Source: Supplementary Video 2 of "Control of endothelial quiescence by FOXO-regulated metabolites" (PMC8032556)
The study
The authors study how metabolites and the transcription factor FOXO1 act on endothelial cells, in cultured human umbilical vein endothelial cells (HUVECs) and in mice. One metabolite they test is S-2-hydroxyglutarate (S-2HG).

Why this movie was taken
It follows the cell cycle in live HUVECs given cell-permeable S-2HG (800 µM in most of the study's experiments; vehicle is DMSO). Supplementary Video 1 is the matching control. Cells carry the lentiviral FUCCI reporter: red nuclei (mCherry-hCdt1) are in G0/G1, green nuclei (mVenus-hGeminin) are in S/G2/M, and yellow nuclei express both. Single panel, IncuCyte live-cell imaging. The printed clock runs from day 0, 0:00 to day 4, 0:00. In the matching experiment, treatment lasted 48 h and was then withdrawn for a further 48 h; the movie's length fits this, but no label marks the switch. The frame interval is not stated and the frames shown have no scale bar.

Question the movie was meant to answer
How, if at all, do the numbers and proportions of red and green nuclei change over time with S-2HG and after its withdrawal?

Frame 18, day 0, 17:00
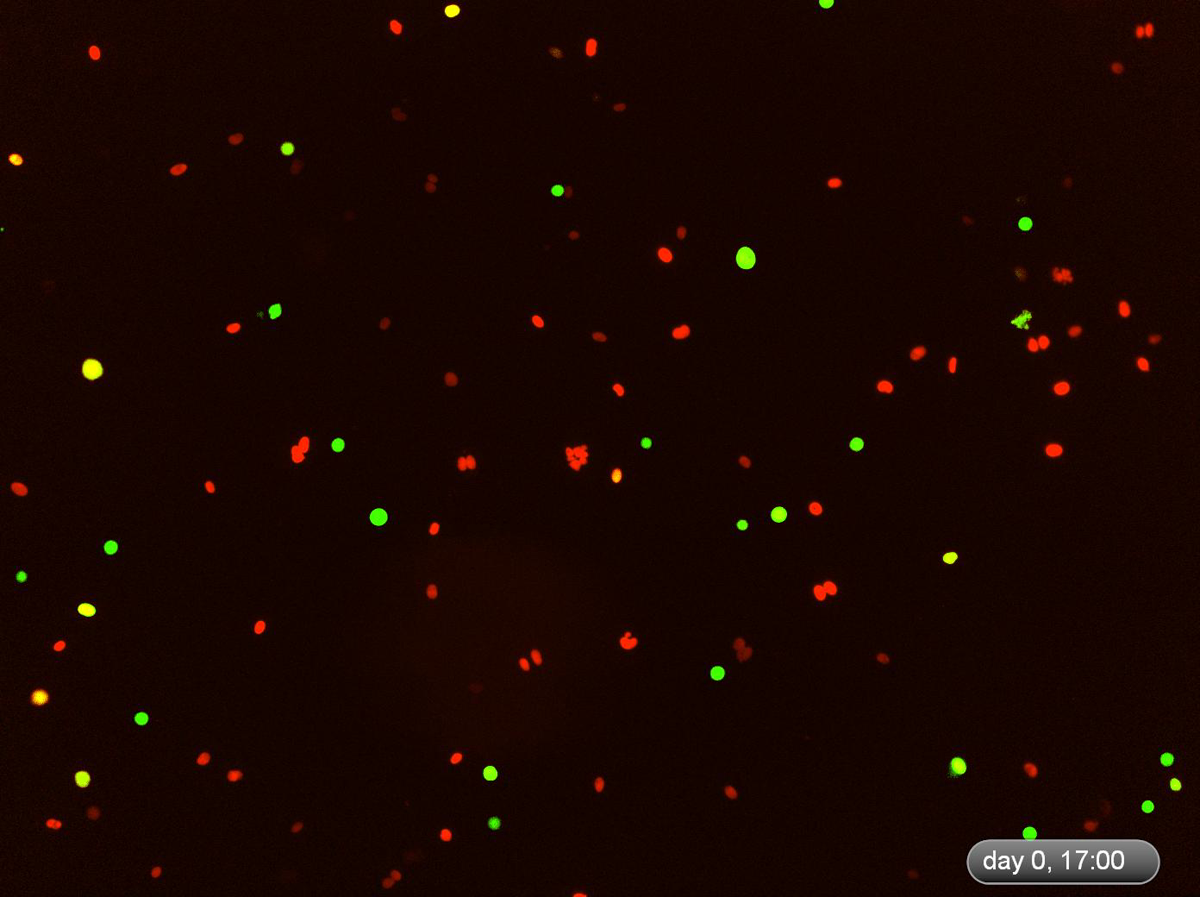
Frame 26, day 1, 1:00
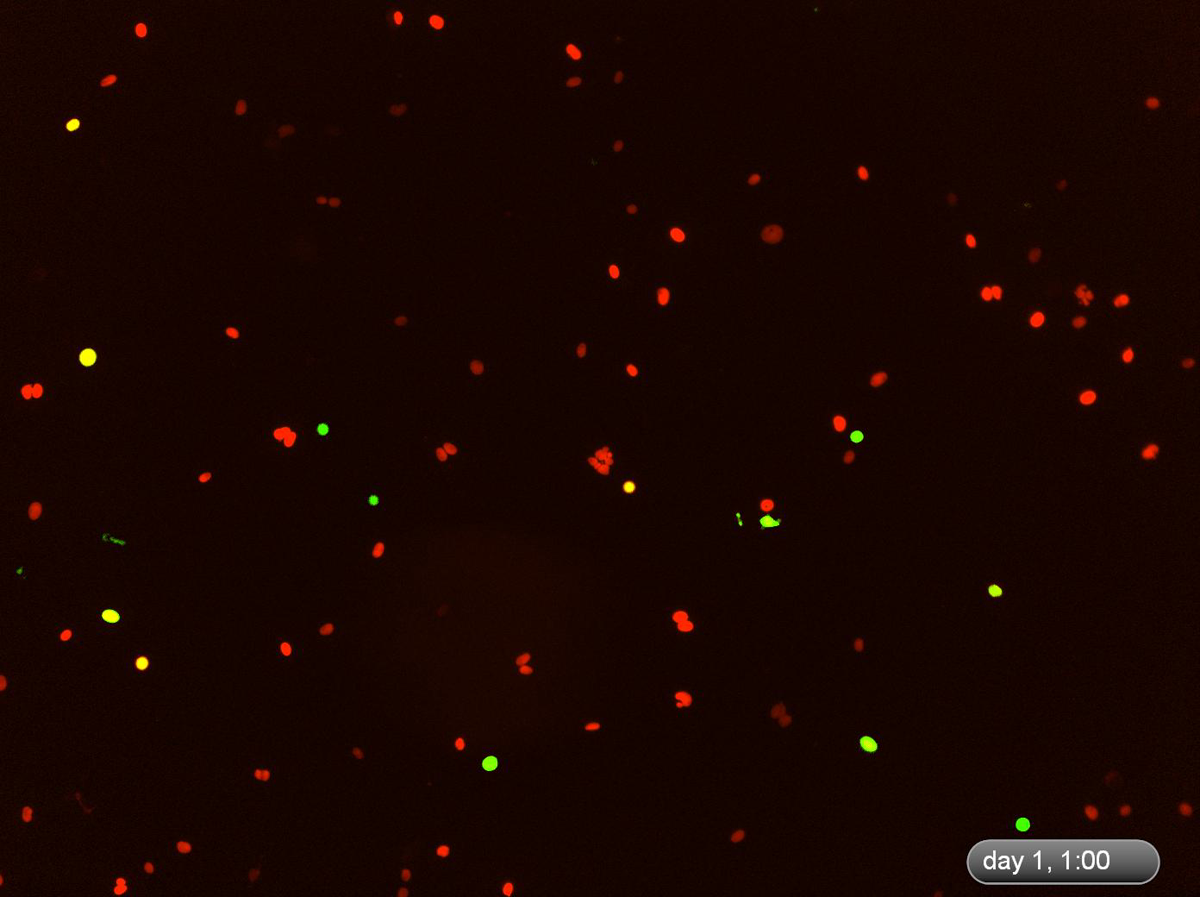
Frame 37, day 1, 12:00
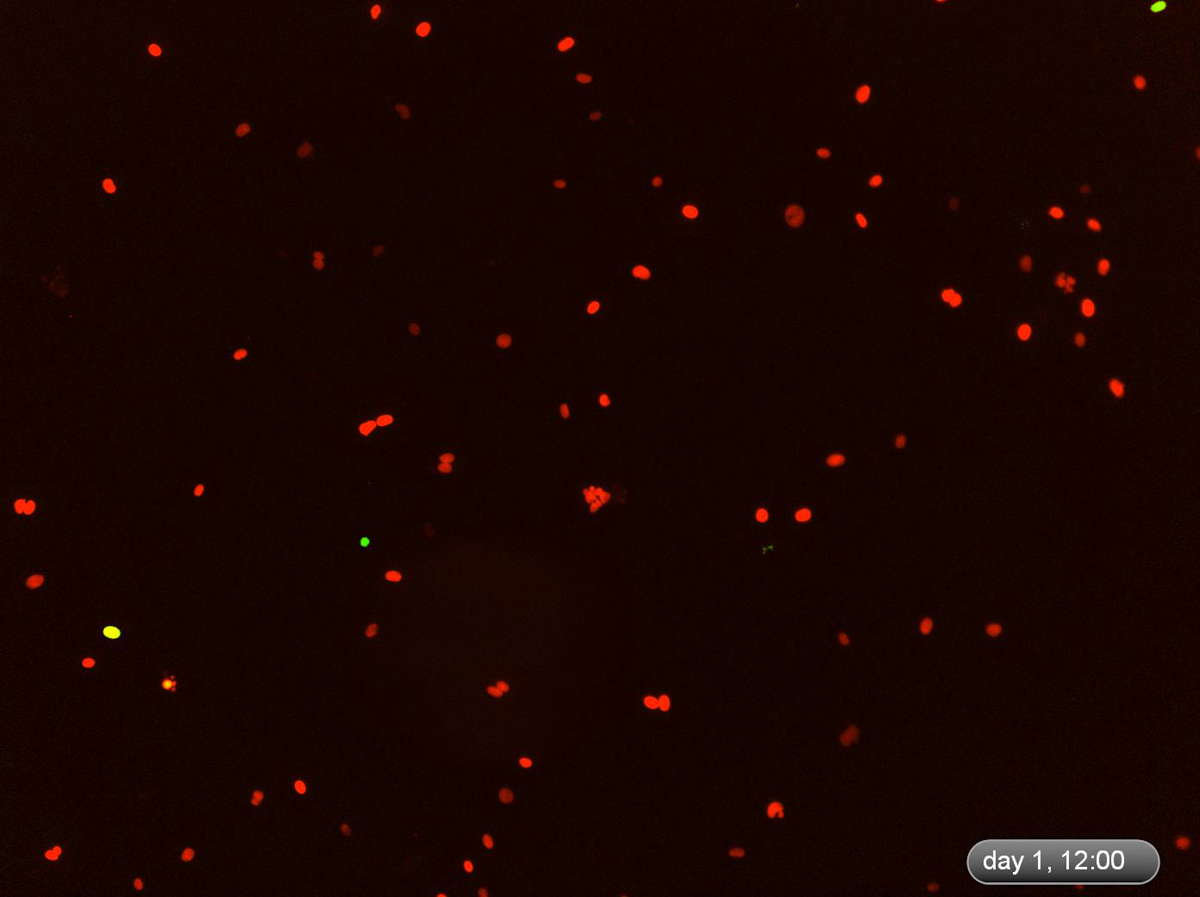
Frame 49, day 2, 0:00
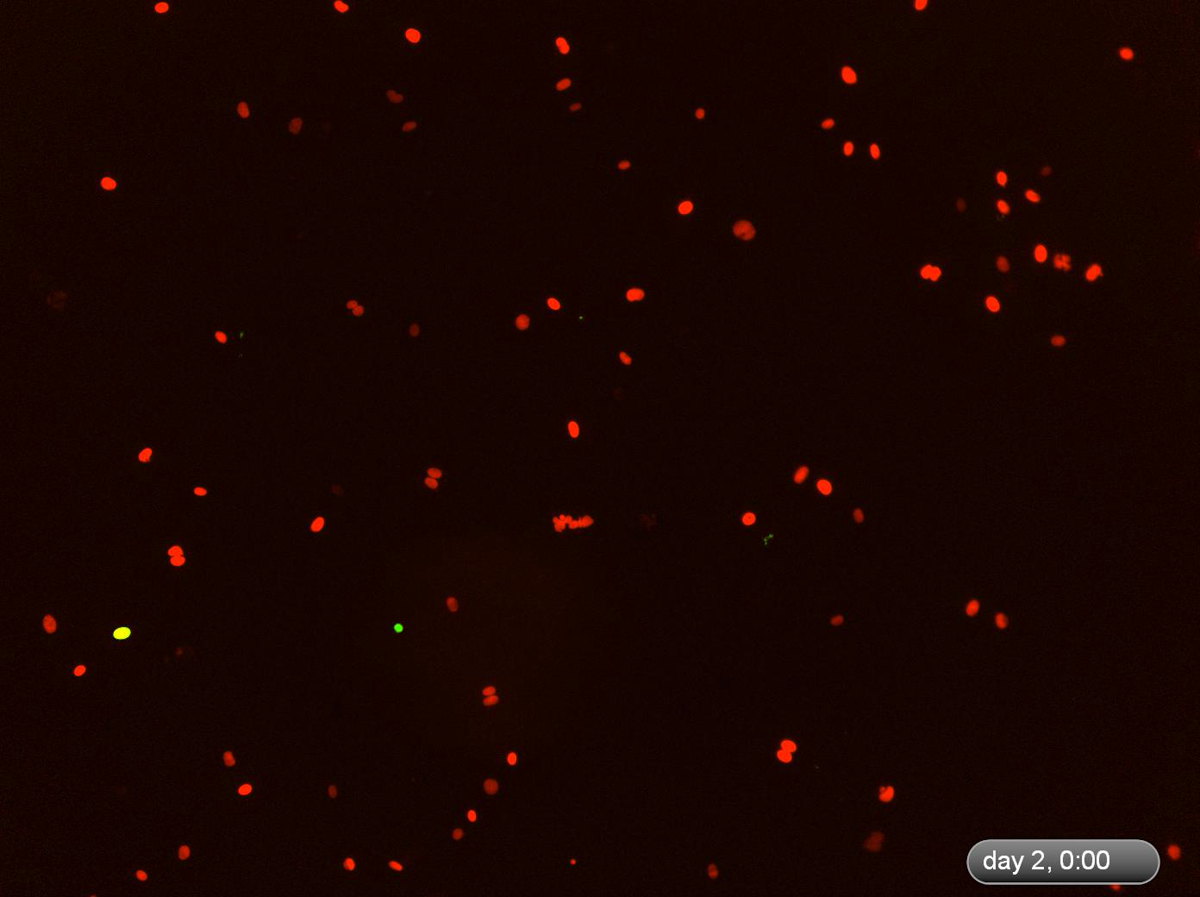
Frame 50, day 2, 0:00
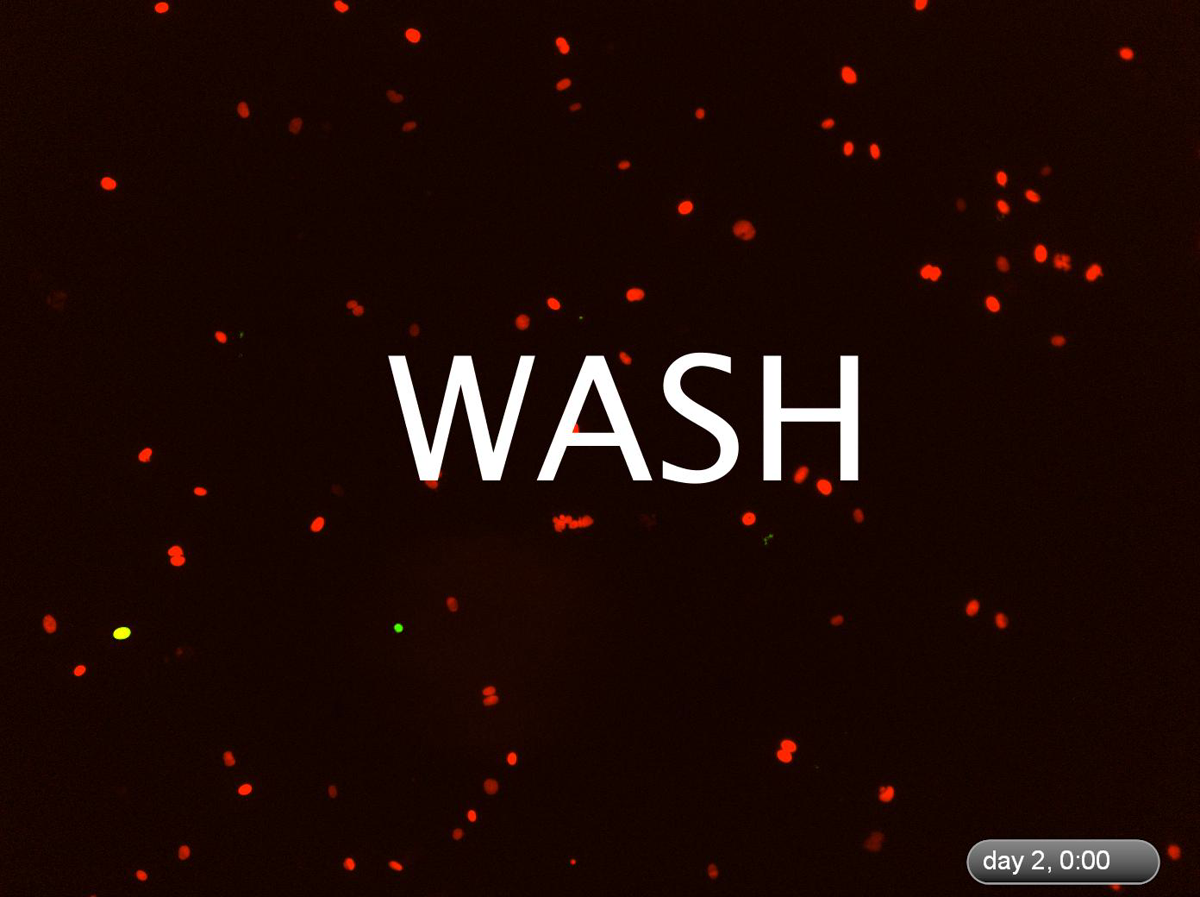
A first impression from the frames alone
A cell that left S/G2 undivided under S-2HG rests about two days, re-enters the cycle and divides in two. Seen: the largest hGeminin nucleus loses its signal by 20:00 on day 0 and leaves one large, dim hCdt1 nucleus. That nucleus regains hGeminin around day 2, 23:00, fills its tailed cell body at day 3, 15:00, and gives two separating dim hCdt1 nuclei by 17:00. Established: tetraploid cells often arrest through p53, and G2-to-G0 exit is often lasting. Inference: metabolite-induced exit from 4N may be a reversible resting state. The cell could replicate to 8N and divide to 4N, or resume a suspended G2 and return to 2N. It may be one rare cell.

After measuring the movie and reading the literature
Cells quit undivided, rest, then divide
In one movie of blood-vessel cells given S-2HG, six cells dropped out of the division programme without dividing, and three of those six were followed through about two days of rest to division into two after the compound was washed out; whether any of them had doubled DNA while resting was not measured.

The test that would settle ploidy, DNA content of the tracked cells, cannot be run on this movie. What follows is a fate claim; ploidy is inferred.

FUCCI marks S/G2/M cells green through hGeminin, which APC/C destroys either at mitosis or, if a cell gives up, through Cdh1 without mitosis. The first reader claimed that one very large nucleus took the second route under S-2HG, rested, and later divided.

The pixels support this. The nucleus is green and growing until frame 20; one frame later the green is gone and a single red nucleus lies in the same place. It stays red for about 50 hours, across the wash, where neighbours keep their pattern. Green returns at frames 79-82, about 22 hours after washout; the nucleus enlarges, the signal fills a tailed cell at frame 96, and two dim red nuclei appear by 98.

It is not a single case. Six undivided exits were seen on days 0-1, and three of the six (target, tracks 46 and 148) were followed to division, re-entering within about two hours of one another. Track 399 re-entered, backed out undivided again, and re-entered; tracks 239 and 262 were not followed to an end. None of 12 control candidates was a clean case, but that is one field with more broken tracks, so cause is untested.

The aborted green phases keep the red hCdt1 reporter. At 30 h 8 of 10 green nuclei under S-2HG are double positive against 1 of 16 in control, though there is no clear difference at frames 1 and 10. Red fell before division in the target and track 46, but was still present in tracks 148 and 399 when last measured. So some exits may be from G1/S rather than G2; track 46, small and dividing at ordinary size, probably was. Only the target looks polyploid: large at rest, about 600 px before mitosis against 227 and 275, with daughters over twice the size of track 46's. It may have begun tetraploid.

The paper reports population ratios and calls the state G0/G1 arrest. Its flow data keep a G2/M fraction at 48 h, when this field has about 2 green nuclei in 82; but Fig. 2g plots a ratio near 0.3, so this hint of hGeminin-negative 4N cells is weak.

Exit from S/G2 to a 4N G0-like state is known after mitogen or CDK4/6 loss, and re-entry from polyploid G0 after genotoxic drugs. What is left as new is the setting and three completed divisions after washout. The deciding test is DNA content of tracked cells at 48 h, with EdU given only after the wash.

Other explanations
1. Withdrawal at G1/S or early S with near-2N DNA. Aborted green phases are double positive: background-subtracted red 98-125 in the target, 150-206 in track 46, about 220 in track 262. Track 46 was small (98-139 px) in its first green phase and divided at ordinary size (227). Favoured for track 46 (0.6), open for 148, 399 and 262 (0.4-0.5), 0.25 for the target.
2. Missed mitosis, slippage or cytokinesis failure between hourly frames: no rounding, position kept, spot apparently kept, same result in six cells. 0.05.
3. Identity switch at the wash or field jumps: unique nucleus, constellation preserved. 0.02.
4. Two overlapping cells: one smooth outline throughout the red frames. 0.03.
5. Suspended G2 resumed without new synthesis, giving 2N daughters: second green phase about 17 h, begins yellow, area rises from about 330 to 610 px, daughters large. 0.2.
6. Reporter artefact (fading, display scaling): neighbouring green nuclei stay saturated in the same frames. 0.02.
7. Spontaneous and unrelated to S-2HG: not seen cleanly in 12 control candidates, but control tracks are more broken and three lobed or paired nuclei did lose green undivided. 0.25.

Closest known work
Nearest, passages read: PMC10338338 (Cornwell 2023). After loss of mitogen signalling or CDK4/6 inhibition up to 15% of post-restriction-point cells reactivate APC/C and exit to a G0-like 4N state, also in primary cells. Same: undivided exit. Different: other triggers, and those cells are said eventually to become SA-beta-gal positive.
PMC12871375 (2026 preprint; passages read): talazoparib or doxorubicin makes breast cancer cells exit G2 to a polyploid G0; 20% of exited talazoparib-treated MCF7 cells re-enter and begin a second S phase. Same: rest and re-entry. Different: genotoxic drug, cancer cells, and one of its two lines is reported with no successful division during talazoparib.
Openings only, not opened: PMC12316910 (G2 damage, tetraploid G1 arrest), PMC8922273 (release from CDK4/6 inhibition), PMC3730083 (proliferating tetraploid fibroblasts), PMC11564245 (PIP-FUCCI in endothelial cells).
Left as new: the setting (S-2HG, primary HUVEC) and three cells completing division after washout. A search for 2-hydroxyglutarate with G2 exit or tetraploidy found no matching paper.

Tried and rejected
Identity break at the three field jumps. Missed mitosis at 20-21. Third daughter: the extra dim nuclei at 97-99 were already present from track 46's earlier division. Integrated red as a DNA proxy (crosstalk; reporter level is not DNA). Raw event list as a rate comparison between movies (links broken or wrong; candidates were viewed instead). Tracks 233, 261 and 292: single dim nuclei after green loss, not counted because an unseen sister is possible. Track 171: nucleus fragments, so death.
Measurements against my reading: double-positive nuclei are not more common under S-2HG at first (6 of 28 against 7 of 24 at frame 1; 12 of 35 against 7 of 22 at frame 10). Red had not cleared in track 148 (108) or 399 (142) at frame 88, the last measured. Daughter tracking failed for target daughter 1 and merged track 148's two daughters. Fig. 2g's plotted ratio is far above the green fraction in this field.

